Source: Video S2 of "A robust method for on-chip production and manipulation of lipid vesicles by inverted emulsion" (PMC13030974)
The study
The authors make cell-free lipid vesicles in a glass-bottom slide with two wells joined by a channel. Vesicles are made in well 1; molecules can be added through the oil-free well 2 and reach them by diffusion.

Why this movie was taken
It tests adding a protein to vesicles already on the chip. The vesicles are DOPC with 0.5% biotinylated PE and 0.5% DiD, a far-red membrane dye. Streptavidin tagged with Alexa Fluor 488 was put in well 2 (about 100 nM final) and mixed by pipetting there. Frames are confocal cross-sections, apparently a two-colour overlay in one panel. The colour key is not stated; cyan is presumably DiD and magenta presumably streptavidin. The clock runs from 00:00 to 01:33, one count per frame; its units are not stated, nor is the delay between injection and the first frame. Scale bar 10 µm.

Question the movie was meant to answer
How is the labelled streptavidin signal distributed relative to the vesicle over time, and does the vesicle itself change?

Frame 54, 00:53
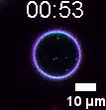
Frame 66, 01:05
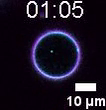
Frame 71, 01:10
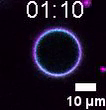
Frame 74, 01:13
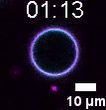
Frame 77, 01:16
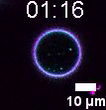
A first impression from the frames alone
Nested DiD rings stay bare beside a coated outer membrane, acting as possible built-in leak sensors. Sharp rings about 3.5 µm across, clear at 01:19 and 01:22, keep the streptavidin-to-DiD balance that the outer membrane had before coating. If they were made from the same lipid mix they carry biotin, so a bare surface means almost no free protein reached the lumen. A bud made from already coated membrane should carry protein, so enclosure before coating is more likely.

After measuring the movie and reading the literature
Inner vesicles stay uncoated behind a coated membrane
In one filmed vesicle, small vesicles trapped inside showed no clear protein coat while the outer membrane became coated, most simply because the closed outer membrane keeps the protein out, although nobody tested whether the inner ones could bind it and a small leak would go unseen.

What is untested comes first: no frame shows that the nested membranes could bind streptavidin, because no outer vesicle is seen opened, and there is no biotin-free comparison. The leak-sensor idea needs both.

The observation itself holds, in one outer vesicle. When streptavidin arrives, the outer membrane's red-to-green ratio goes from 0.226 to about 1.1 and stays there. In 12 of the last 48 frames a larger DiD-bright object lies near the inner face, and several are rings. All 12 read 0.06-0.21, below bare membrane. They may be repeated views of one nested vesicle. Two readings are less clean: at the ring peak alone the ratio is 0.23-0.37, and three of five smaller late objects read 0.26-0.39. Video compression probably explains both, but a coat of up to 5-15% of the outer density cannot be excluded.

How did they get there? A bud drawn from coated membrane should carry the coat, so that origin is disfavoured. The source's Fig S1A shows rings and lipid masses inside vesicles before any streptavidin, and coated outer membranes with cyan contents after it. Video S5, without streptavidin, shows many nested rings from its first frame. Enclosure during preparation is the simplest account. In this vesicle, however, no large nested object is seen in the first 46 frames. That may be sampling: the section shrinks by 8% and its ring broadens with it, as focus drift would produce. Real shrinkage is not excluded.

The leak reading is weak even if biotin is present. The outer vesicle's own inner leaflet offers about ten million biotins, while one lumen-full at 100 nM brings about 300,000 molecules (assumes even lipid mixing). Shared over that surface it would colour only a few percent of sites, likely undetectable. Luminal red rises with the bath, and its excess over out-of-focus membrane grows slightly, so a modest leak is neither shown nor ruled out. Fig 3A also has a faint magenta haze and spot within the outline.

Neither part is new in kind. Shielding of inner biotin by an outer membrane was used to sort nested vesicles (PMC3501477), and inner vesicles have served as reporters of what crosses the outer one (PMC12464136). The source text retrieved does not discuss bare inner vesicles, though its supplement displays them.

Permeabilising with a protein-sized pore, with biotin-free nested controls, would decide it. As it stands this is an ordinary observation: a closed membrane probably keeps a protein out.

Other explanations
1. Nested membrane lacks accessible biotin, or is DiD-rich oil/lipid debris: about 20%. For: no control; bright lipid masses in Fig S1A. Against: one lipid-oil mix is described; clear rings are seen.
2. Inward budding from already coated membrane: about 3%. Should give R/G near 1.07; 12 of 12 detections are at or below 0.21.
3. Budding before coating, or protein excluded from the bud: about 12%. For: first seen at frame 47; radius starts falling near frames 9-12, as streptavidin arrives. Against: inclusions precede streptavidin in Fig S1A; ring broadens as radius falls.
4. Colour artefact (compression, channel timing, saturation): about 7%. For: ring-peak ratios differ from whole-disc ratios, and small objects have unreliable colour. Against: the same overlay reads 0.226 bare and 1.07 coated on the outer ring; no displaced magenta ring.
5. Outer vesicle leaks but nested ones do not bind: about 10%, overlapping rival 1. Luminal red rises 3.0 to 6.7 after coating while outside rises 4.7 to 10.3 (slope 0.62, r=0.82); out-of-focus coated membrane predicts about 4.7 of 5.9 late units. The excess grows from -1.3 to +2.4, a trend in the direction of leakage that out-of-focus bath light could also give.

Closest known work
Nearest: PMC3501477 (opened passages). Vesicles of 1% biotinylated lipid are enclosed in a non-biotinylated giant vesicle by emulsion transfer; released ones bind a streptavidin surface, intact nested ones do not. Same: an outer membrane hides inner biotin from streptavidin. Differs: designed compositions, surface-bound streptavidin, used for sorting, no leak reading.
PMC12464136 (opened passages): inner vesicles of multivesicular vesicles report passage of nystatin, and it cites Wheaten et al. 2013 for fluorescent detection of polypeptide passage. Same: inner vesicles as permeation reporters. Differs: rupture timing of a small antibiotic. Wheaten et al. was not found or read.
PMC6856842 (opened passages): earlier inverted-emulsion optimisation; lipid clumps mentioned, no nested shielding found.
PMC4021875 (abstract opening only): oligovesicular vesicles by micromanipulation.
Left as new: only that accidental nested vesicles in this preparation look bare beside a soluble-streptavidin coat.

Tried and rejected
Red-excess blob search in the lumen: fires equally before coating, so it says nothing. Small luminal dots: whitish before streptavidin, colour unreliable. Luminal red as leakage: confounded by out-of-focus coated membrane and bath light, though its excess rises with time. Late onset as new bud formation: confounded by a section change that resembles focus drift. Scale-bar pixel measurement in a check mixed in label text and was discarded; about 21 px per 10 µm was read from the displayed bar.

